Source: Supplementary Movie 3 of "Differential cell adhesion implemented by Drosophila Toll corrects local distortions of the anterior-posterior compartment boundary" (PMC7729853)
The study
The authors film the abdominal epidermis of living Drosophila pupae, where histoblasts form anterior (A) and posterior (P) compartments that meet at the AP boundary. They test what the transmembrane receptor Toll-1, expressed in P cells, does at this boundary, using knockdown, overexpression clones and tracking of cell shapes and vertices.

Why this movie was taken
It is the control animal (no Toll-1 knockdown), showing an A cell at a place where the AP boundary is locally distorted; a companion movie shows the knockdown. Single panel, live confocal imaging. Green outlines the cells at their junctions (probably E-cadherin::GFP, used for the paper's cell tracking); the cyan-blue fill marks P cells (probably a hh or en reporter). The markers are not stated for this file. A is left and P is right. The paper used intervals of 15 s, 3 min or 5 min; which applies here is not stated. No clock or scale bar is visible in the first and last frames; the analysed animals were about 21-23 h after puparium formation.

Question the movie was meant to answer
How, if at all, do the apical area, shape and neighbour contacts of the A cell at the boundary, and the positions of its vertices, change over time?

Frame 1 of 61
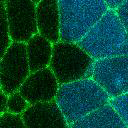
The abdominal epidermis is a single sheet of histoblasts joined by adherens junctions, which the junctional label outlines. Actomyosin pulling along each junction, balanced by adhesion and by the neighbours' tension, sets every cell's apical area and the position of its vertices. A and P cells are separate lineages that normally stay unmixed while cells rearrange. In this same pupal tissue, other work found raised tension on A-P junctions, which biases rearrangements toward separation, although Myosin II is clearly enriched there only briefly after A and P cells first meet (PMC10022687). P cells here carry the fill marker and express the receptor Toll-1. This control animal keeps Toll-1, so the movie asks what becomes of an A cell sitting where the border is distorted.

That A cell now bulges into P territory. It touches four P cells around its upper, P-facing and lower sides, keeping A neighbours only along its anterior side and a short upper contact. Its apex is broad, larger than those of the small and lower A neighbours, and tapers to a vertex pointing into the P compartment, so it has not visibly collapsed. Some P-marker signal lies just inside its lower P-side corner, perhaps because a P neighbour leans beneath the A cell's junctions. One frame cannot show whether the cell is advancing, being pulled back or shrinking; tension is not measured here.

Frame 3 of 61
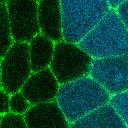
The A cell keeps all its neighbours over this short interval, but its junctions are beginning to shift, with the clearest change on its P side. The strip of P marker just inside its posterior face narrows progressively, as the short junction with the middle P neighbour moves anteriorly until it nearly meets the edge of the marker fill. This fits a P cell body that already leaned under the A cell, with the apical junction now catching up, although a small change in focal depth could contribute.

The A neighbours drift slightly toward P while the A cell's two posterior vertices move slightly the other way, so its apex looks a little narrower along the AP axis. Uneven junctional pulling, with the P-facing border drawn back or the cell's own apical actomyosin tightening, would probably do this; passive compression by the shifting A tissue is an alternative. No junction has been lost, and the change is too small to call sustained constriction.

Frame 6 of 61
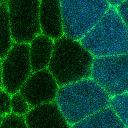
The A cell relaxes and re-expands its apex, so the slight narrowing I noted earlier was a transient change and not the start of a lasting constriction. Most of the gain comes in the last two steps, adding very roughly a fifth to the apical area. The vertex it shares with its upper A neighbour and the first P cell retreats, lengthening the short A-A contact. Its posterior vertices shift slightly toward P and its anterior vertex slightly toward A, so the cell opens in several directions and does not simply slide across the border.

The likely cause is a drop in the cell's own medial or junctional actomyosin tension; pulling by neighbours could also contribute, and myosin is not visible here. Many epithelial cells show such reversible area fluctuations. The short junction with the middle P neighbour straightens and stays intact. All neighbour contacts persist, so the bulge into P territory is neither corrected nor resolved by exchange.

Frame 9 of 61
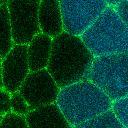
The A cell keeps opening its apex, extending the expansion noted earlier by very roughly another 15%, now mostly along the compartment border. Its vertices with the first two P cells move away from its lower P-side vertex, while its width along the AP axis barely changes. A continued fall in the cell's own apical tension would fit. Lower junctions in the surrounding P tissue also shift downward, so neighbours may be pulling it open lengthwise.

The overlap with the middle P neighbour reappears. P marker spreads progressively inside the A cell's lower posterior corner, and the junction there turns from crisp to diffuse. The P cell's lateral side probably slopes under the A apex again, since other junctions stay sharp enough to make defocus alone unlikely. The narrowing of this strip that I read as the junction catching up was therefore reversible.

All of the A cell's neighbour contacts persist, and its tip keeps its position within P territory.

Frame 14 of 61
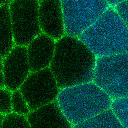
The A cell's expansion peaks here and turns into a contraction. Its apex gains about another 6% up to frame 12, then loses about 8% in two steps, ending slightly smaller than before. The upper vertices shared with the first two P cells come down after the peak. The anterior vertices with A neighbours shift toward P, especially late, while the small A neighbour in front widens. The posterior vertices also end slightly further toward P, so the cell is displaced a little while it starts to shrink. Actomyosin tension returning in the cell's own apex would probably explain the turn; A neighbours pushing from the anterior side, or P cells pulling, could explain the displacement, and the movie cannot separate these.

The junction with the middle P neighbour changes in step: the strip of P marker inside it widens to the peak, then narrows, and the junction itself becomes straight and crisp over the last frames, leaving marker mainly at the lower posterior corner. The P cell's slope under the A apex has probably begun to steepen, with junctional tension possibly straightening the contact, although focus may contribute. All contacts persist, and two steps of shrinking do not yet show sustained constriction.

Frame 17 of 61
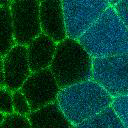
The A cell keeps contracting its apex, losing roughly 15% of its area in a steady run over three steps and reversing part of the earlier expansion. Its posterior vertices withdraw from P territory while its upper vertices, shared with the upper A neighbour and the first two P cells, move inward. The anterior and lower-anterior vertices barely move, so the cell shrinks mainly from its P-facing side and is not simply shifted as a whole.

The contact with the middle P neighbour shortens modestly and stays straight, with a denser junctional line by the end. The strip of P marker inside that border shrinks by about a third, mostly to the lower corner. Renewed actomyosin tension along the P contacts or across the A cell's own apex would probably produce this one-sided retreat. Neighbours pressing inward are an alternative, since the upper A cell extends downward.

All contacts persist. The bulge is shallower, but earlier reversals mean this may be another fluctuation, not the start of lasting constriction.

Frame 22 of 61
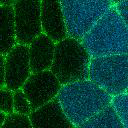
The A cell remains at its reduced apical size, losing perhaps another 7%. The rapid contraction described before therefore slows without clearly rebounding. What changes most is how its perimeter is divided among neighbours. The vertex shared with the first two P cells slides toward P, so the first P cell gains contact length while the second loses some. Contacts with the lower A and lower P neighbours each shorten by roughly a sixth, as the ends of both draw inward, while the contact with the small A neighbour lengthens by about a tenth. No neighbour is gained or lost.

The junction with the middle P neighbour moves slightly farther anteriorly, making the bulge a little shallower, but keeps nearly its length. Unequal junctional tension probably drives this vertex sliding, perhaps with local pulling by P neighbours, since uniform constriction would shorten all contacts. P marker first fades further, then a narrow strip returns inside the lower posterior corner, again consistent with a sloping P cell side, though focus may contribute: the P-P junction just beyond it also blurs.

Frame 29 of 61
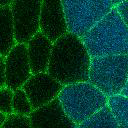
The A cell re-expands its apex, regaining about 20% of its area, nearly all of it after frame 26. The earlier contraction was therefore another reversible phase and not the start of progressive constriction. Growth goes into A territory and along the border: its lower-anterior vertex moves anteriorly, its contact with the upper A neighbour lengthens by about a third, and the small A neighbour in front narrows. Its junction with the middle P neighbour stays nearly in place, so the bulge neither deepens nor retracts. Falling tension in the A cell's own apex would probably produce this, with the anterior neighbours yielding; contraction of the small A neighbour is an alternative.

The lower P neighbour narrows as its posterior vertices shift toward A. The short, strongly labelled P-P junction there persists without a neighbour exchange. The strip of P marker inside the A cell is strongest around frames 23-25, while the apex is smallest, then recedes as the cell opens, again suggesting a changing slope of the P cell side, or focus. The A cell keeps all its contacts.

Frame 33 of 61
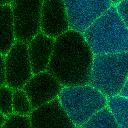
The A cell keeps opening its apex, adding very roughly another 15-20%, and the direction of growth has changed. Earlier it gained space in A territory; now its P-facing side yields. The junction with the lower P neighbour moves away first, flattening that cell's top, and then the upper vertices shared with the first two P cells retreat. The vertex between the second and middle P cells moves toward P, so the contact with the middle P neighbour lengthens by about a quarter and the bulge deepens slightly.

The small A neighbour widens near its upper end instead of narrowing further, which weakens my alternative that its contraction was opening the A cell. Lower tension in the A cell's apex or along its P contacts would probably let the border stretch; pulling by P neighbours is also possible, and tension is not visible here.

All neighbour contacts persist. The A cell has now fluctuated through shrinking and regrowth, without being squeezed out of P territory.

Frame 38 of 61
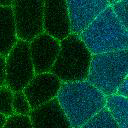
The A cell contracts its apex strongly, losing about 30% of its area, slowly at first and most clearly after frame 34. This is the largest contraction so far, and it returns the apex to about the size it had before the preceding growth. Unlike the earlier one-sided retreat, the border closes from several sides: the upper vertices come down, the junction with the lower P neighbour rises, and the anterior border moves toward P. The contact with the first P cell shortens by over a third and that with the lower A neighbour by nearly a third; contacts with the upper A and middle P neighbours shorten by only about a sixth, the lower end of the middle P contact swinging anteriorly late.

The small A and lower P neighbours widen into the vacated space, each by about a fifth in area. Tension across the A cell's own apex would probably draw in so many junctions together, though expanding neighbours could also compress it. P marker inside the posterior border fades almost completely as that junction sharpens. All contacts persist; whether the cell rebounds again remains open.

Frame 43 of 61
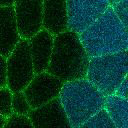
The A cell rebounds, reopening its apex by roughly 13% and recovering part of the space lost in the strong contraction, so that contraction was reversible too. Its area is steady at first, then grows mainly from frame 40 on, almost entirely into A territory. The border with the small A neighbour sweeps anteriorly and that neighbour narrows by about a quarter. The A cell's contact with the lower A neighbour lengthens by nearly a third and that with the small A neighbour by about a sixth, while the upper A contact hardly changes in length.

The P-facing side does the opposite: the vertex between the second and middle P cells moves anteriorly, the contact with the middle P neighbour shortens by about a fifth and that with the lower P neighbour slightly. The cell thus shifts toward its own compartment, making the bulge slightly shallower without exchanging neighbours. Tension along the P contacts probably holds that border in while the A side yields. Contraction of the small A neighbour, an explanation I had played down, again fits the timing and could be pulling the cell open. P marker returns inside the posterior border and the upper part of the middle P junction blurs as the cell expands, perhaps reflecting a sloping P side or focus.

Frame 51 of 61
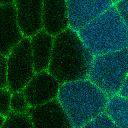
The A cell opens its apex by a further 20%, peaking at frame 48, and then begins to contract again, ending about 12% larger than when this phase began. Growth moves from the A side to the P-facing side. The vertex shared with the upper A neighbour and first P cell retreats first, by about frame 46, briefly lengthening the contact with the first P cell before that contact shortens again. From about frame 47 the vertex between the second and middle P cells shifts toward P and stays there, deepening the bulge again. The P-side tension I suggested earlier was therefore not a lasting restraint. The anterior border ends nearly where it began, although the small A neighbour narrows somewhat, so contraction of that neighbour cannot readily explain this phase; lower tension in the A cell's apex or along its P contacts probably does, or P cells pull. The upper and lower sides start to draw in after the peak, while the P-side vertex still holds its place.

P marker spreads back inside the posterior border as that junction turns broad and diffuse, and stays there as shrinking starts. The middle P cell's side probably slopes under the wide apex, though focus may contribute. All contacts persist, so the cell is still neither constricting progressively nor leaving P territory.

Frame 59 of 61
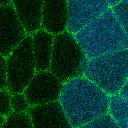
The A cell contracts its apex again, losing very roughly a quarter of its area by frame 56 and then holding at that size, which cancels the gains of the last two phases. Its P-facing side does most of the closing: the vertex between the second and middle P cells withdraws anteriorly, shortening the middle P contact by about a fifth and making the bulge about a quarter shallower. The vertex with the upper A neighbour and first P cell comes down by frame 56, cutting the contact with the first P cell to under half, but the contact partly recovers and that neighbour is not lost. The lower P junction rises mainly after that, and its contact shortens by over a quarter. The anterior border moves toward P and back, ending near where it started, so the cell is not simply carried toward A.

Renewed tension in the cell's apex or along its P contacts probably drives this, though spreading P neighbours could press inward. P marker inside the posterior border recedes abruptly at frame 54, as the apex shrinks, and then returns to its earlier strength by frame 59, when the area is steady and the middle P junction is diffuse again. P marker therefore follows contraction only part of the time. All contacts persist, so the contraction was not used to drop a neighbour.

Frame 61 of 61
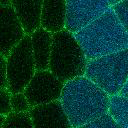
The A cell stops contracting and reopens its apex slightly, by about 7%. Its borders with the small and upper A neighbours shift a little outward, while its P-side vertices stay nearly in place, so the earlier P-side closure does not continue.

The junction with the middle P neighbour becomes straighter and crisper as P marker inside the posterior border falls to about half. The P cell's side has probably steepened under that junction, though focus may contribute. Because this happens without contraction, sharpening is not a reliable sign that the A cell is constricting.

The A cell ends within about 6% of its starting area after repeated contraction and relaxation, with every neighbour contact kept and a shallower bulge still present. Its actomyosin tension probably fluctuates without a ratchet to make shrinkage permanent; in other fly tissues, stabilising the apex between myosin pulses is what turns pulses into lasting constriction (PMC7403717). What Toll-1 in P cells contributes can only be judged against the knockdown.

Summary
Histoblasts hold their apical outlines by balancing actomyosin tension along junctions, and probably across the apex, against their neighbours' pull. At this distorted boundary, the A cell pulsed without collapsing. Its apical area peaked at frames 12, 32 and 48 and was lowest at about frames 3, 25, 39 and 56. Each contraction from a peak removed about 30%, each re-expansion restored most or all of it, and the cell ended within 6% of its starting area. A pulse lasts roughly 14-22 frames. The interval is not stated; at 15 s, which the study's myosin movie uses, that would be about 4-5 min, within the 1.5-6 min reported for pulses driven by medial myosin in the fly amnioserosa (PMC4656187).

Comparing start and end shows a trend under the pulses. The cell lengthened along the border by roughly a quarter and narrowed along the AP axis by about a seventh. Its P-side tip withdrew while the A-P border above and below it moved toward P, so the bulge became about a third shallower. Most of this happened by frame 26; afterwards the depth rose and fell with the pulses. Tension favouring a straighter border probably contributes; drift of the whole field is too small to explain it. Neither myosin nor force was imaged.

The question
The A cell's apical area fluctuates reversibly, with no lasting constriction (frames 3, 12, 25, 32, 39, 48, 56). Its shape changes from about as wide as long to elongated along the border (frames 1, 29, 61). All three A and four P contacts persist and none is gained, though contact with the first P cell shrinks to under half around frames 55-57. From start to end, contact with the small A neighbour grows by about two-thirds while contact with the lower P neighbour shrinks by about 40%. P-side vertices move back and forth, with net retreat toward A; the upper vertices move along the border. The movie answers the question for area, contacts and shape in this one cell; rates in minutes are unknown. In the companion knockdown movie the A cell also pulses, with similar swings, so pulsing itself does not need Toll-1 at its normal level. What Toll-1 adds needs many cells from both conditions.

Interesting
First, the bulge flattens by a third while area returns to its start (frames 1, 25, 61). Border straightening may therefore not require lasting A-cell shrinkage. I am fairly confident in the geometry, less in the cause. Track vertices in many cells, and laser-cut the A-P contacts to compare recoil with A-A and P-P contacts.

Second, the pulses open and close different sides: expansion favours the A side by frame 43 and the P side by frame 48. Tension may vary contact by contact, not only across the whole apex. Confidence is moderate that the asymmetry is real, low for its origin. Image tagged myosin with the junctions and test whether medial or junctional peaks precede contact shortening.

Third, P marker repeatedly spreads inside the posterior junction (frames 1, 11, 24, 50, 59) and recedes, most completely at frames 36-40, without reliably following area: it is strong at two area peaks but weak at the one near frame 32. The middle P cell's lateral side may tilt under the A apex. Confidence is low because focus could mimic this; fast z-stacks with a membrane marker would decide.

